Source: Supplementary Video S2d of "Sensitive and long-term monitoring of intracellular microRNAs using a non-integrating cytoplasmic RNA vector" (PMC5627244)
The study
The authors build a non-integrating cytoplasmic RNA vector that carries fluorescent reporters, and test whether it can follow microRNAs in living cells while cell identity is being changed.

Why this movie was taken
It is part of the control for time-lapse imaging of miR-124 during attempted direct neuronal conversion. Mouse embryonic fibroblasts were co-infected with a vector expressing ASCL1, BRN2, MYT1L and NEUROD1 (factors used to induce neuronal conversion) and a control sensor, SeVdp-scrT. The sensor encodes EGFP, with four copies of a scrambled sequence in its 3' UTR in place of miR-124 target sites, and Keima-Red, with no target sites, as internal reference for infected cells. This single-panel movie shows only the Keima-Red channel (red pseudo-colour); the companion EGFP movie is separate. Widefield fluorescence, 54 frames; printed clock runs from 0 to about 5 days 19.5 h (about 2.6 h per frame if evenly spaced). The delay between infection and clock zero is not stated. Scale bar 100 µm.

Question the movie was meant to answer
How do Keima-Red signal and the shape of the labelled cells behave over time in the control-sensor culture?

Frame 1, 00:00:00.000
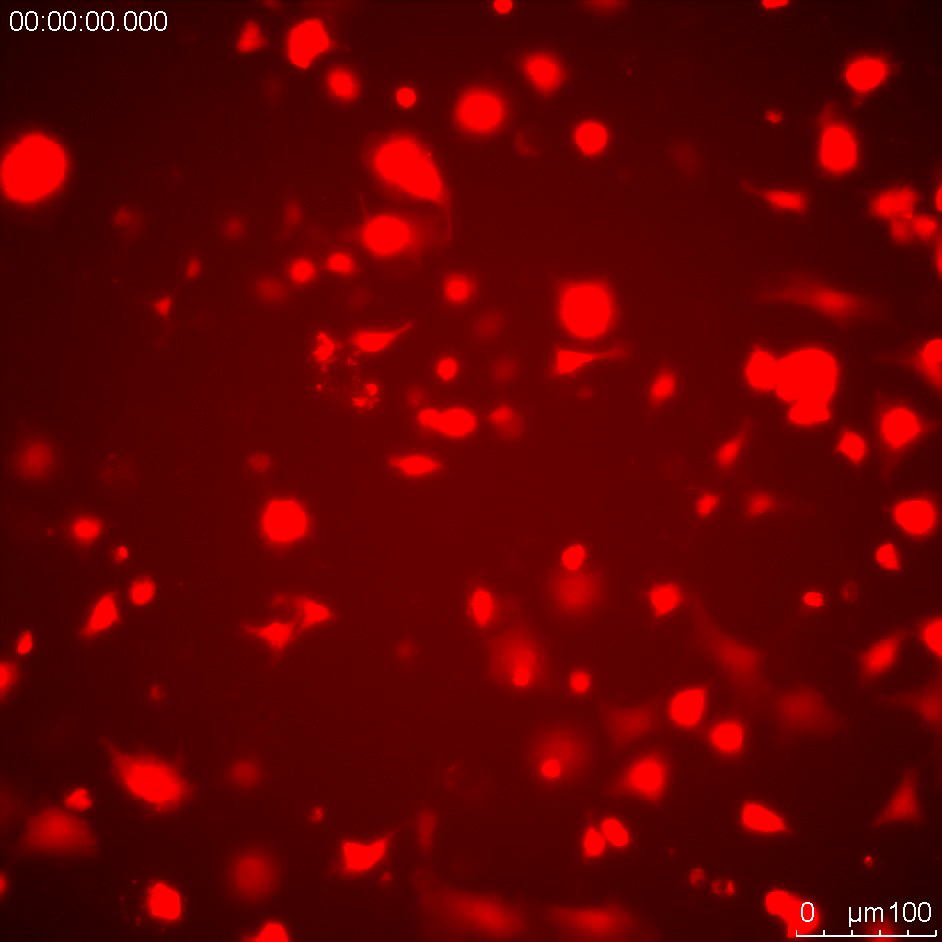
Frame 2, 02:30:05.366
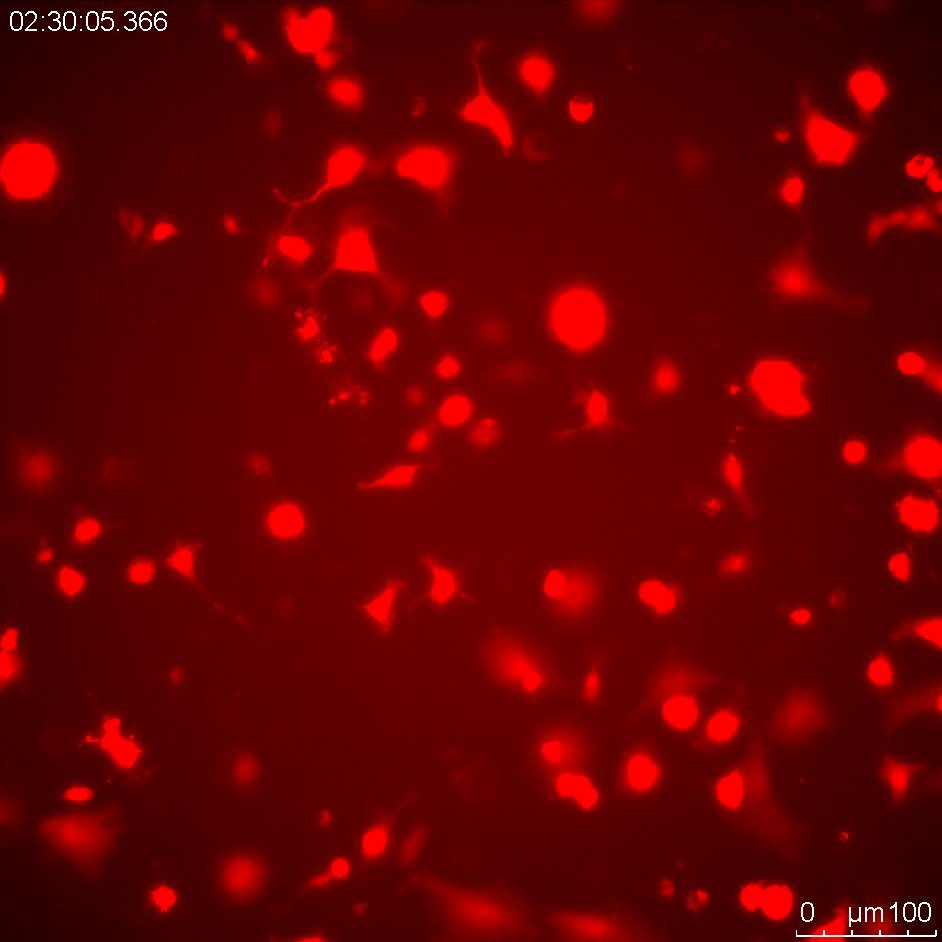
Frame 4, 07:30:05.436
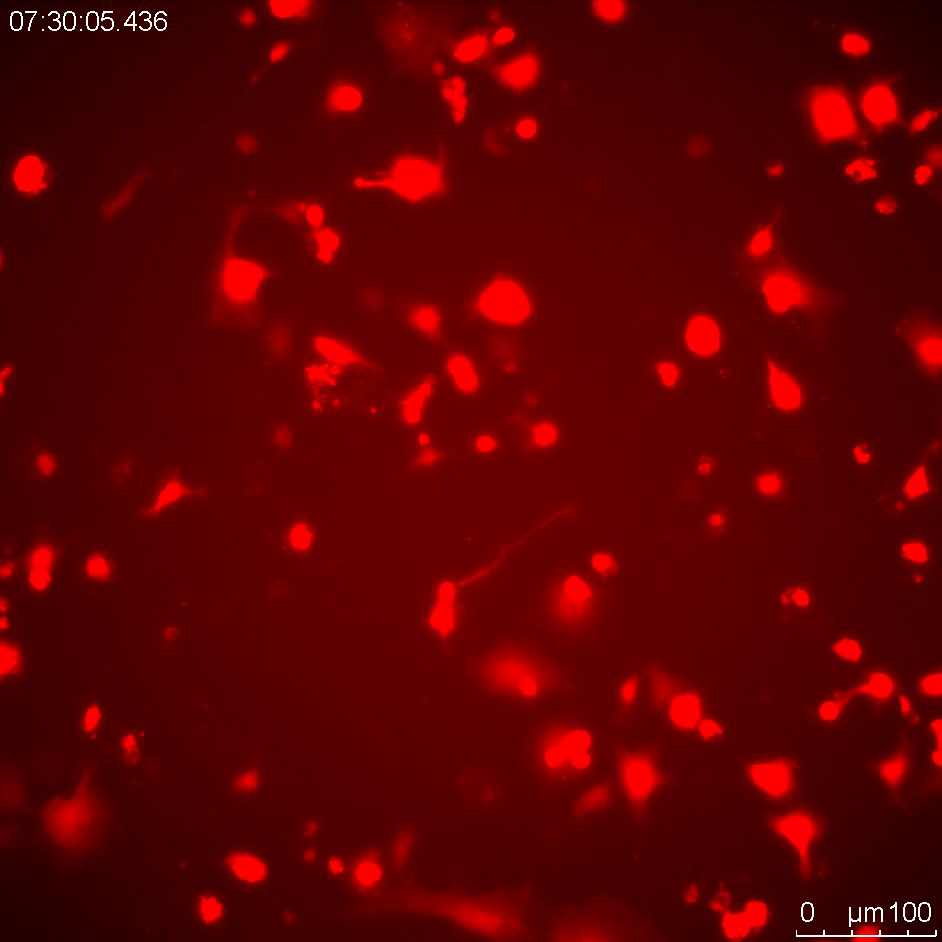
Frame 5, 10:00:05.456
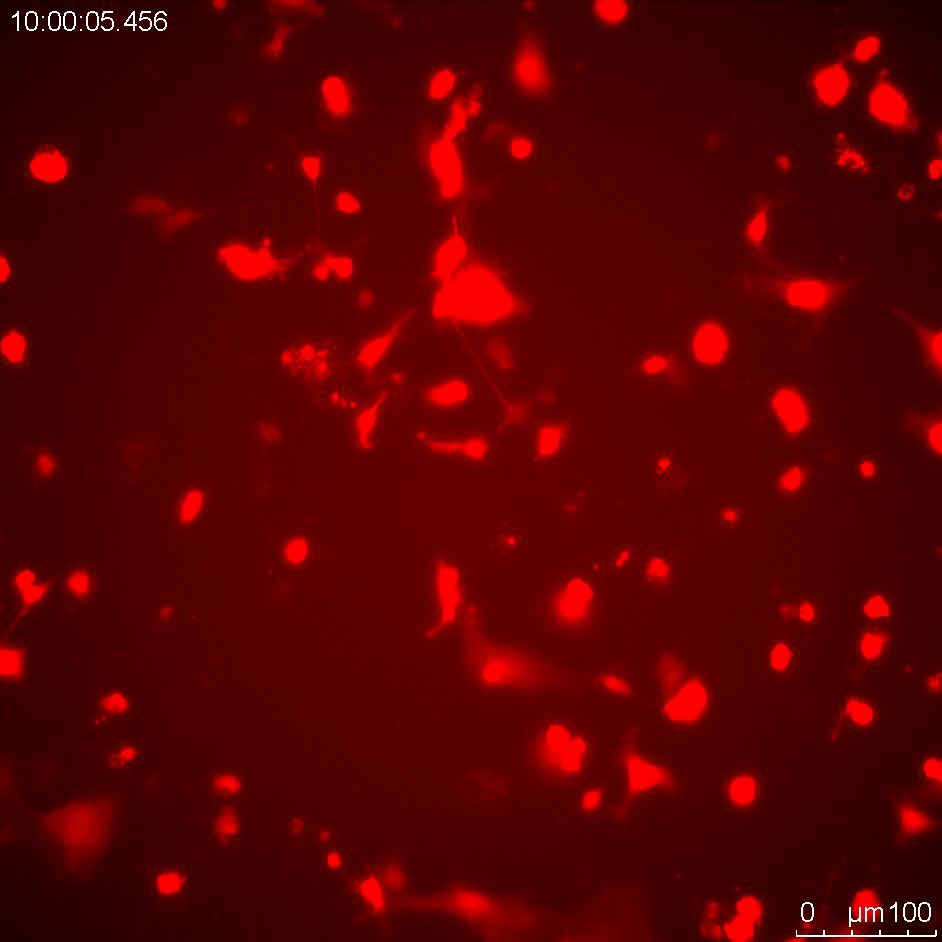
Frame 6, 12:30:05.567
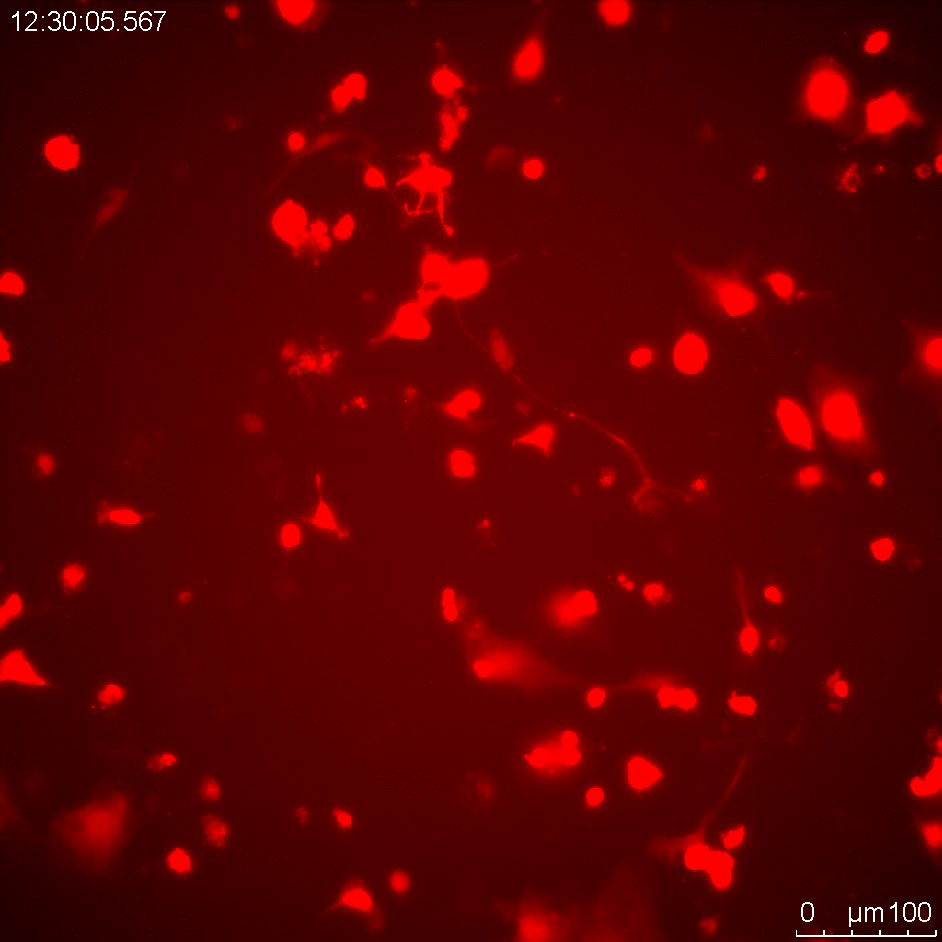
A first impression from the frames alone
Keima-Red and EGFP come apart in a sensor that should not respond to miR-124. From the notes' comparison with the companion movie: bright Keima-Red bodies with little EGFP rise from about 9% to 55%, although the EGFP carries only scrambled sites. Seen here: many of these bodies are small, round and persist for hours beside fragments. Inference: EGFP is quenched or degraded in dead or engulfed cells while Keima survives, so a low EGFP/Keima ratio can imitate microRNA repression. Off-target microRNA binding or differing promoter position effects are less likely but not excluded.

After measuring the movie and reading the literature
Some dying cells lose green, keep red
In a control culture whose green reporter should not respond to the tested microRNA, nine followed bodies shrank and lost most of their green signal within one 2.5-hour frame while keeping part of their red reference signal, so collapsed cells can look like cells in which a microRNA has switched the reporter off.

No viability dye, phase image, lysosome inhibitor or Keima excitation ratio is available, so the cause and mechanism below are inferred; only the images are shown.

The scrT sensor is a control: its EGFP carries scrambled sites, so EGFP and Keima-Red should stay together. The paired movies overlay to within 1.4 pixels and show yellow cells with processes beside small red bodies. EGFP-poor objects rise from 12 of 99 at frame 1 to 52 of 95 at frame 29, then settle near 40%. The first reader's figures hold, but as a peak and plateau, partly through loss of green cells. They also mix categories: about 7 of the 52 are neurite pieces and about 3 are large ring-shaped or diffuse cells. Early low objects are mostly compact (21 of 27 at frame 12, against 18 of 52 high ones), but by frame 29 compactness no longer separates the classes.

Following single bodies is more informative. In nine selected events, total EGFP fell to 10-37% and Keima to 35-66% within one frame as the body shrank; core Keima was unchanged in seven. The only fully unsaturated case then stayed flat for hours. A strict search gives 11 such changes against 2 with time reversed; looser searches are weak or at chance. Since EGFP usually lasts about a day (established knowledge), microRNA repression cannot explain these nine. The second field shows similar collapses with a smaller excess (8 against 4), beside genuine miR-124 repression.

I infer that these nine cells died. That death explains most EGFP-low bodies is likely (about 70%) but extrapolated, because few could be linked to a green parent. The reader's acid quenching is one of two live mechanisms. Keima's acid stability, efferocytosis probes and cells with red rings favour it. The drop in total Keima, a bleb that stayed green and documented GFP loss at membrane damage favour leakage. The movies cannot choose.

A slower drift also exists in control neurites, from 0.72 to 0.30-0.40, against 0.07-0.09 with the miR-124 sensor late on, so the paper's main contrast survives.

Fig. 2d's control merge already shows red-only bodies, unremarked in the passages I read. Nearest known work is GFP loss at membrane damage (PMC6100089). What remains is a modest caution: exclude dead cells before reading low EGFP/Keima as microRNA activity.

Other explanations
1. Acid quench or degradation after engulfment (the reader's): supported by known Keima acid stability and by about 3 ring or diffuse cells at frame 29. No phagocyte is seen around most followed bodies, but an unlabelled one would be invisible. 45% as main mechanism; untested.

2. MicroRNA or other repression in living cells: kinetics exclude it for the nine events. It is not excluded for the rest. scrT neurites drift in EGFP/KR from 0.72 to 0.30, then 0.40, and neurite pieces enter the low class. Flat cells in scrT stay at 0.8-1.55 (two regions, noisy, plus one near-empty early region at 2.0). About 15% as a notable contributor to the low class.

3. Display, bleaching, saturation or registration: red bodies sit beside unchanged yellow cells; registration holds; one event is wholly unsaturated. Saturation makes the other eight pre-drop values lower limits for at least one channel. About 3%.

4. A red corpse drifting into a green cell's place: real for some candidates (2 to 15 reversed events; one neurite case). Six of nine followed bodies moved 11 px or less.

5. Living phagocytes or cells with lysosomal Keima: a minority, viability untested.

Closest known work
Nearest, opened: PMC6100089. By flow cytometry GFP is retained in apoptotic cells with intact membranes and lost when the membrane is compromised. Same: GFP loss at death. Differs: no red reference, microRNA sensor or single-cell time course.

Opened: PMC11024195, epHero. mCherry-eGFP in apoptotic cells: green quenches in acidic phagosomes, red persists. Same: green loss with red survival. Differs: fused probe, designed assay.

Opened: PMC7279612. Keima is acid-stable and protease-resistant, in MEFs expressing mKeima-LC3B. Same: a reason for KR survival. Differs: monomer fused to LC3B.

Abstract openings only: PMC6695441, normal tissue cells can engulf other cells; PMC4207750, green and red proteins differ in acid sensitivity.

Left as new: only the appearance and approximate size of this confounder in a dual-fluorescence microRNA sensor, and its one-frame kinetics. Two searches for that found no match; limited search.

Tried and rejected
- Strict tracking: 1 scrT and 2 124T events.
- Births of low bodies with a green parent within 25 px: 14 of 198, about chance.
- Isolated-body search: good at 12 px (11 against 2), poor at 20 px (24 against 15).
- Compact-round shape as a marker of the low class: works at frame 12, fails at frames 29 and 54.
- Slow repression, bleaching, misregistration as causes of the nine events: rejected.
- Leak against acid quench: cannot be separated here. My earlier preference for leakage is withdrawn, since core KR is unchanged in 7 of 9.

